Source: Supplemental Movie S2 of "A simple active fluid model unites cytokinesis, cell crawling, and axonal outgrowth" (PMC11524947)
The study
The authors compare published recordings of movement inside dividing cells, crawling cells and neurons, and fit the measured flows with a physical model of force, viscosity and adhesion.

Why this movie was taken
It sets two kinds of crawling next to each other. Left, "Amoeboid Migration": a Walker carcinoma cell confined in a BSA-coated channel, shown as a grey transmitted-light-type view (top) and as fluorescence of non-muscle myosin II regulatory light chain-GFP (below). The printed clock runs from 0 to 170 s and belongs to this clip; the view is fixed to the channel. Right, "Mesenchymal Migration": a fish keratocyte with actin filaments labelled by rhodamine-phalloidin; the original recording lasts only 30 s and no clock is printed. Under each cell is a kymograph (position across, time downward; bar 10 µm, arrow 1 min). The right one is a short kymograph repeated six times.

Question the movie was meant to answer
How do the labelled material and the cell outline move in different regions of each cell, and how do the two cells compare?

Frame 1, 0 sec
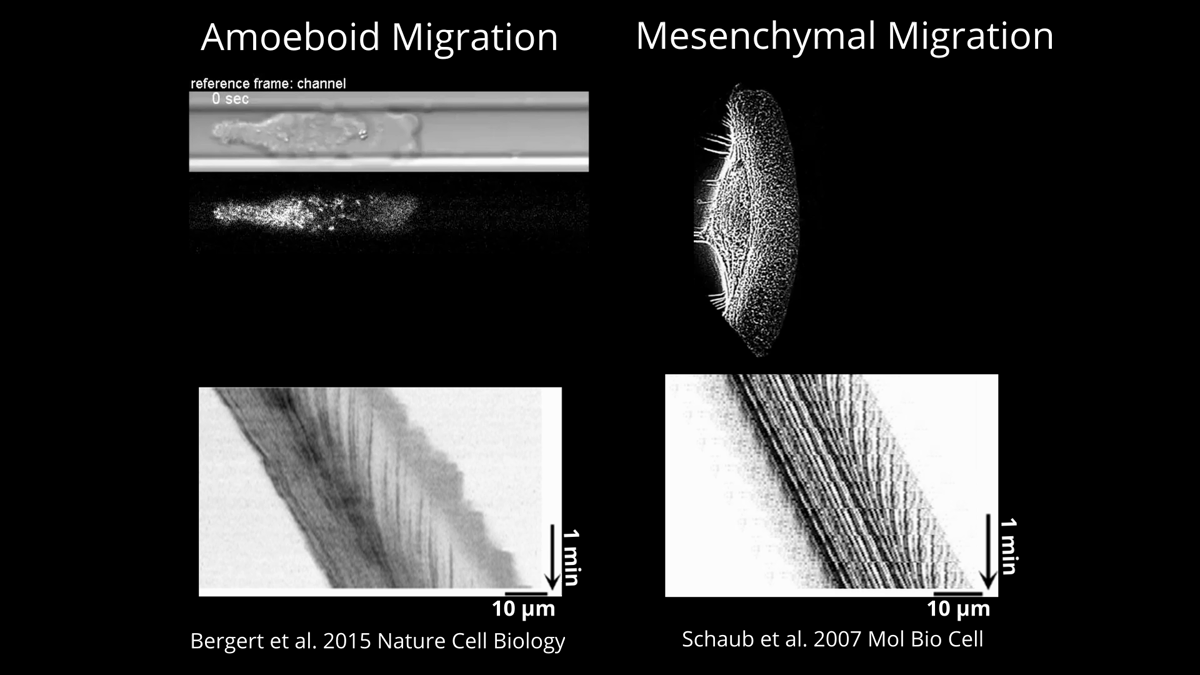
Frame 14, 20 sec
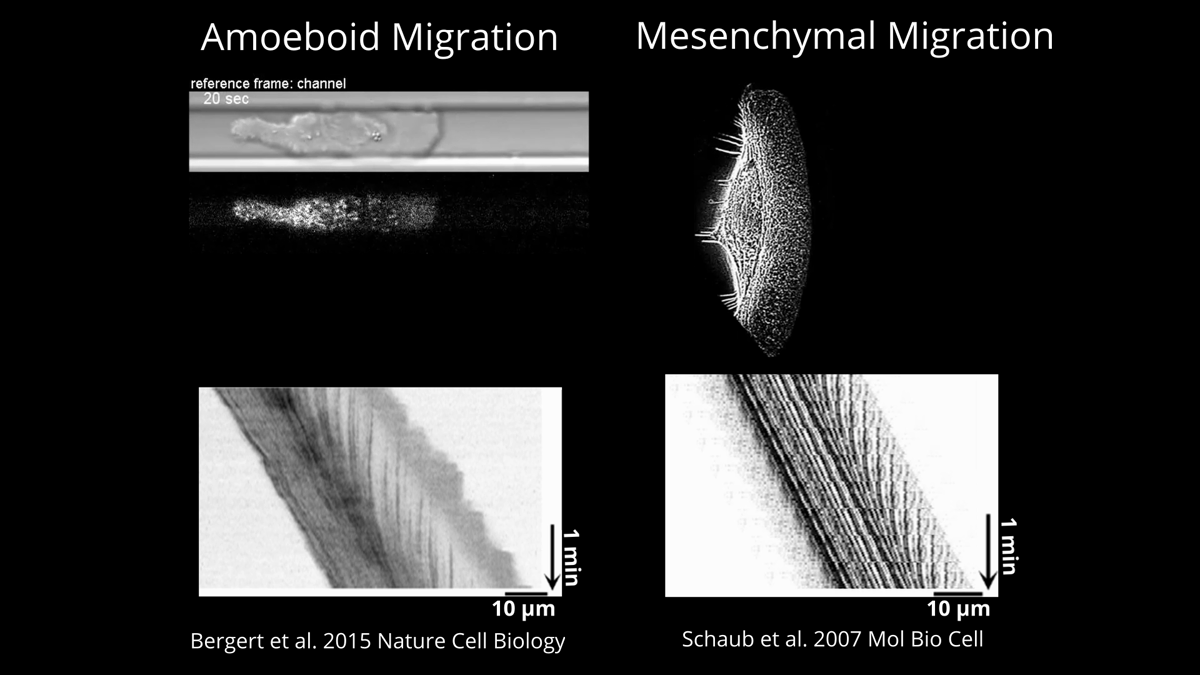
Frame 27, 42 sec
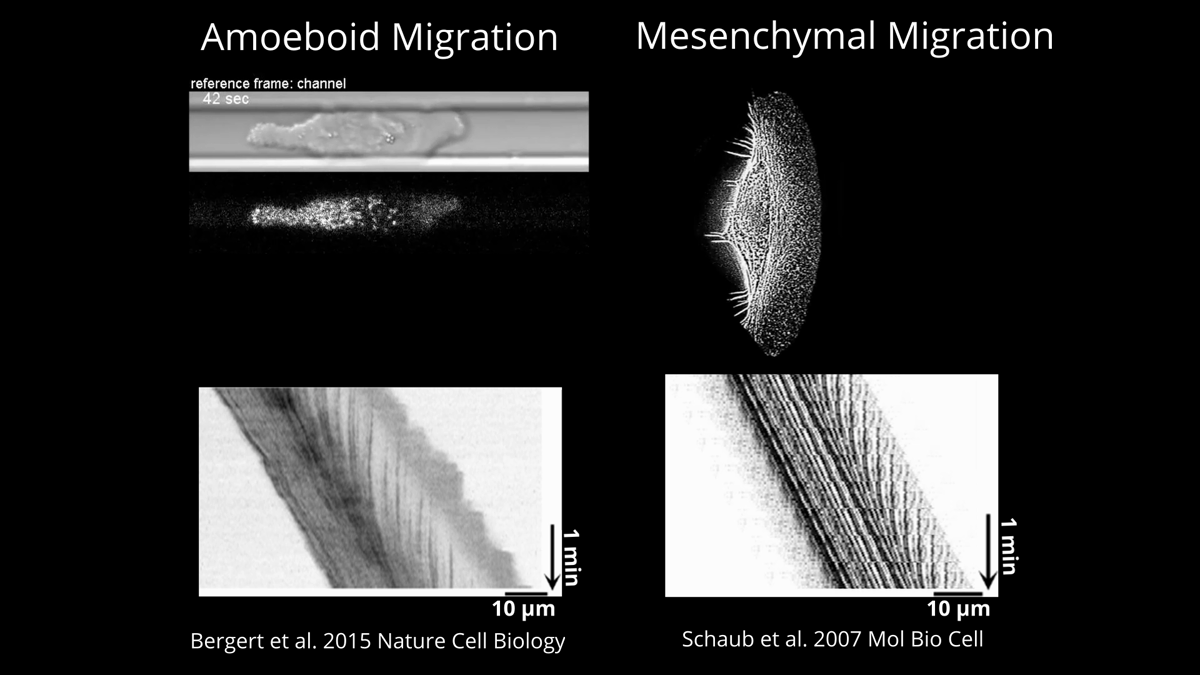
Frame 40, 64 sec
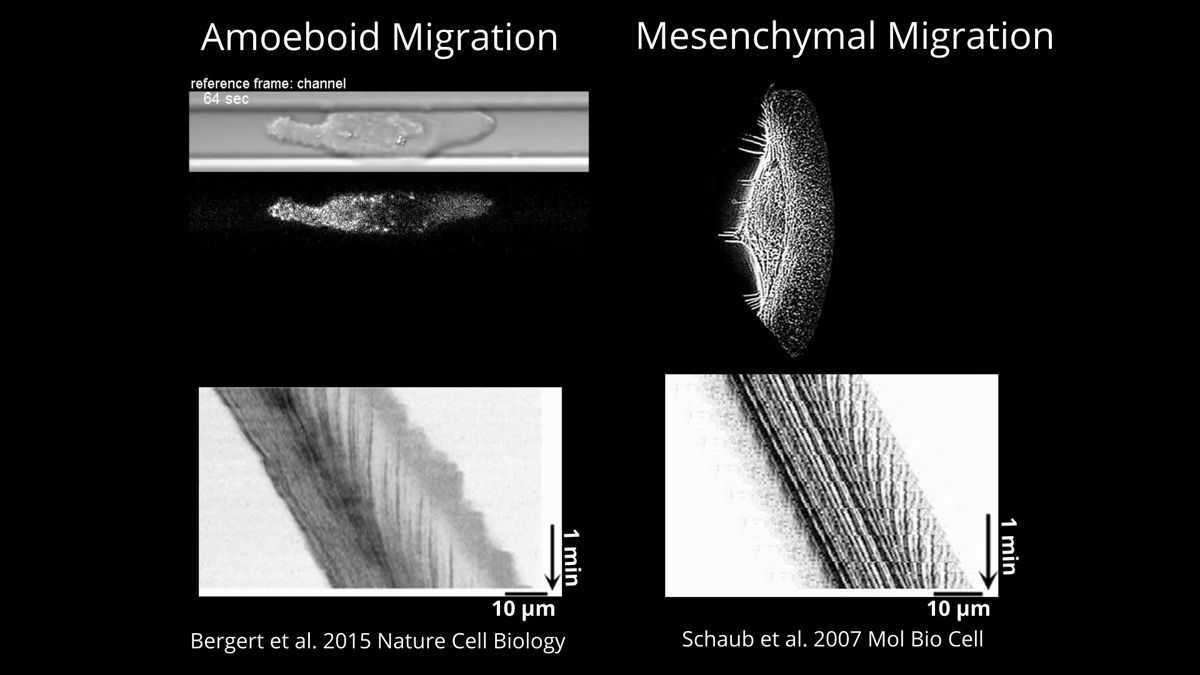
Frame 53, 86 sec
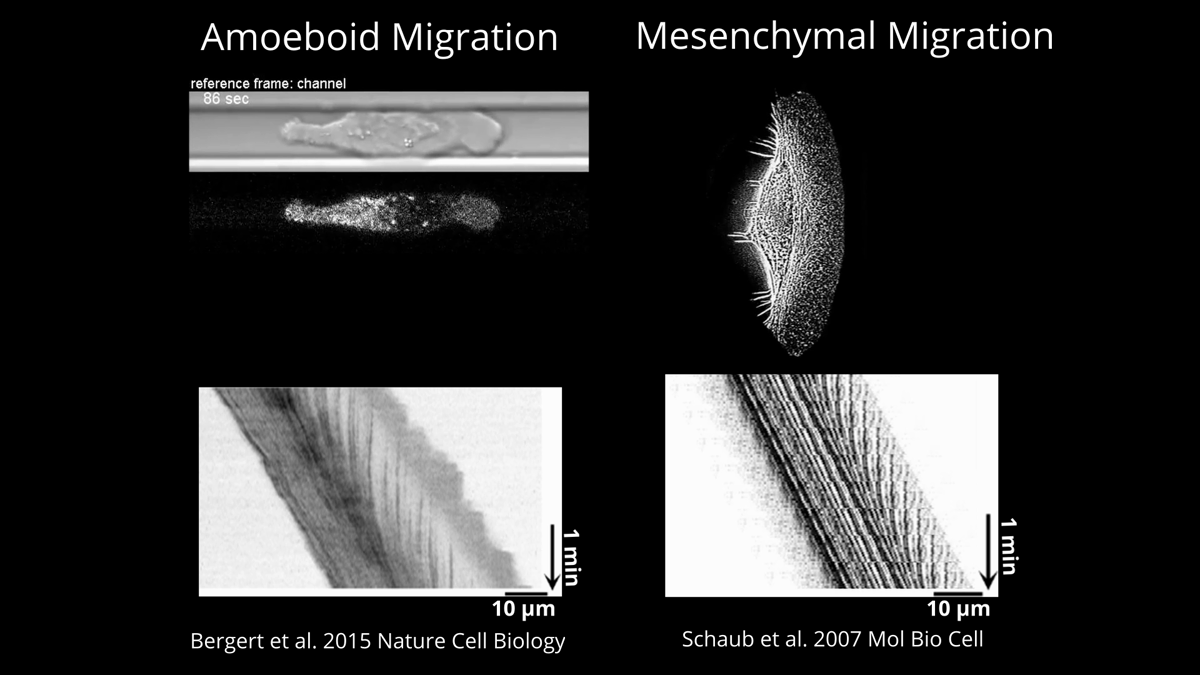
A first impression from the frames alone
Tail retracts at nearly constant speed while the front pauses, jumps and changes shape. Frames: the tail gains similar ground in every interval from 0 to 170 sec. The front tapers, stalls (about 64-70, 82-92 and 130-136 sec) and bulges (74-78, 94, 122, 152 and 168 sec) without an evident tail pause or surge, so cell length goes up and down. Inference: rear contraction behaves like a constant-rate drive and the front like an intermittent valve. Cap widening, or an unseen change in height, would store the displaced volume during pauses. If pressure were equal throughout and rear contraction were load-sensitive, each bleb should speed the tail briefly; no such response is apparent at 2 sec sampling. The rear may be limited by wall friction or cortical turnover rather than by front resistance.

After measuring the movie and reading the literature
Cell's rear speeds up when its front bulges
In one cancer cell squeezing along a channel, the rear looks as if it moves steadily, but tracking shows it moving faster than its local norm in 11 of 12 two-second intervals with a large front bulge, so its speed is not independent of the front.

The first reader saw a tail that glides while the front stutters, and concluded that the rear is a constant-rate drive indifferent to the front. The contrast is real; the indifference is not. Everything here rests on one cell, and pressure, volume and sub-second order, which a causal claim needs, cannot be measured from this clip.

The clip holds 86 distinct images at 2 s spacing, 17 duplicates removed. The front advances in jumps (coefficient of variation 1.16) and the tail more evenly (0.34). On a minute scale the tail is close to a straight line, as the kymographs of Figs 2B and 6B show.

Tracking the texture of tail, neck and body shows what the eye misses: rear speed fluctuates above tracking error, and with the front. In 11 of 12 intervals with a large gain in front area, mean rear speed exceeds its local median, against about 45% of intervals overall. The correlation with newly covered area is 0.51 for the tail, 0.54 for the neck and 0.63 for the body, each above every circularly shifted control, the tail only narrowly. It holds in each third of the movie. At 76 s the cap swells sideways without tip advance and the rear still surges. In the 64-70 s stall, cited as lacking a tail pause, the tail is slow.

The match is imperfect. The bulge at 152 s and the tip jumps at 72 and 168 s have no rear surge; rear surges at 18 and 106 s have no large bulge. The tail-tip edge shows the link only weakly.

Image jitter is unlikely: the wall and front-half myosin foci stay nearly still, and the myosin channel, tracked separately, agrees. Uneven frame timing is not fully excluded; one test was inconclusive, though rear regions sometimes differ strongly within an interval, which a shared time error cannot produce.

By the first reader's own refutation test, tail acceleration at front steps, the constant-rate reading fails, with the caveat of 2 s sampling. The simplest alternative, inferred, is a cell of nearly fixed volume in which rear and front must move together. Rear speed is nearly symmetric around each bulge, so neither end is shown to lead.

I found no front-rear timing in the source paper's passages and figures examined. A bleb review already states that front bleb inflation brings concomitant retraction of the back. This is one quantified example of known behaviour. The other movies add no independent cell, and Bergert 2015 could not be opened.

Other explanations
1. Constant-rate rear drive with the front as an independent valve (first reader). For: tail smooth at minute scale; rear surges at 18 and 106 s without a large bulge. Against: rear above local median in 11 of 12 bulges; about 1.5-fold slower in stalls than in jumps. About 0.06.
2. Pulsed rear contraction drives each bulge. For: also gives zero lag at 2 s; some surges broad (46-50 s, 140-144 s); rear surges without a bulge at 18 and 106 s; the 140 s surge precedes the bulge peak by one frame. Against: rear speed 2 s before a bulge is near its mean (tail 1.58 vs 1.50, neck 1.58 vs 1.55, body 1.29 vs 1.31). Sub-second lead not excluded. About 0.25.
3. Irregular frame intervals scaling all motion. No decisive test: area against speed has log slope about 1 and area divided by speed is uncorrelated with speed, as a time error would give, and near-still foci cannot show it. Against: regions do not scale together (156 s: tail 1.19, body 2.93; 144 s: 1.47, 0.27), area-body partial r given tail 0.47, and the printed clock rises evenly. The body-minus-tail measure failed to beat its null (0.25 vs 0.28). About 0.1.
4. Stage jitter or tracking noise. Against: wall and foci stable, small closure error, two channels agree. About 0.02.

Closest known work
Nearest opened: PMC9337749 (passages), review of blebs: blebbing cells keep their volume and 'bleb inflation at the cell front results in a concomitant retraction of the cell back', citing Charras 2005 and Goudarzi 2017, 2019 (originals not opened). Same: front bulge with rear advance. What is left as new: only a measured, interval-by-interval example in one channel-confined Walker cell, with front cortical foci nearly still.
PMC3989058 (passages), review: pressure equilibrates fast in some cells and slowly in M2 melanoma cells; bears on mechanism.
PMC12019219 (passages): Walker cells in agarose channels, bleb-based, myosin at the rear, retrograde flow; no bleb-by-bleb rear speed in the passages read.
PMC11068741 (passages): monocytes in channels, movement correlates with rear contraction; not bleb timing.
PMC6485532 (Bergert 2015): tried, unavailable; it may already contain this analysis.
PMC5051935, PMC4522647: not opened, search results only.

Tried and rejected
Threshold tracking of the tail tip: noisier than texture tracking (r with tip step 0.23 and 0.37), and the transmitted-light edge sticks near x = 149 after 160 s, a background-model seam. Texture tracking was used instead; the weaker result is reported. Tip position as the only front measure misses sideways bulges such as 76 s; newly covered area was added, valid from about 14 s. Wall debris as jitter reference: unusable where the cell passes; upper wall and myosin foci used. Body-minus-tail compression against area: below its null (0.25 vs 0.28). Log-slope test for uneven timing: did not exclude it. A rear lead before bulges: not found at 2 s.

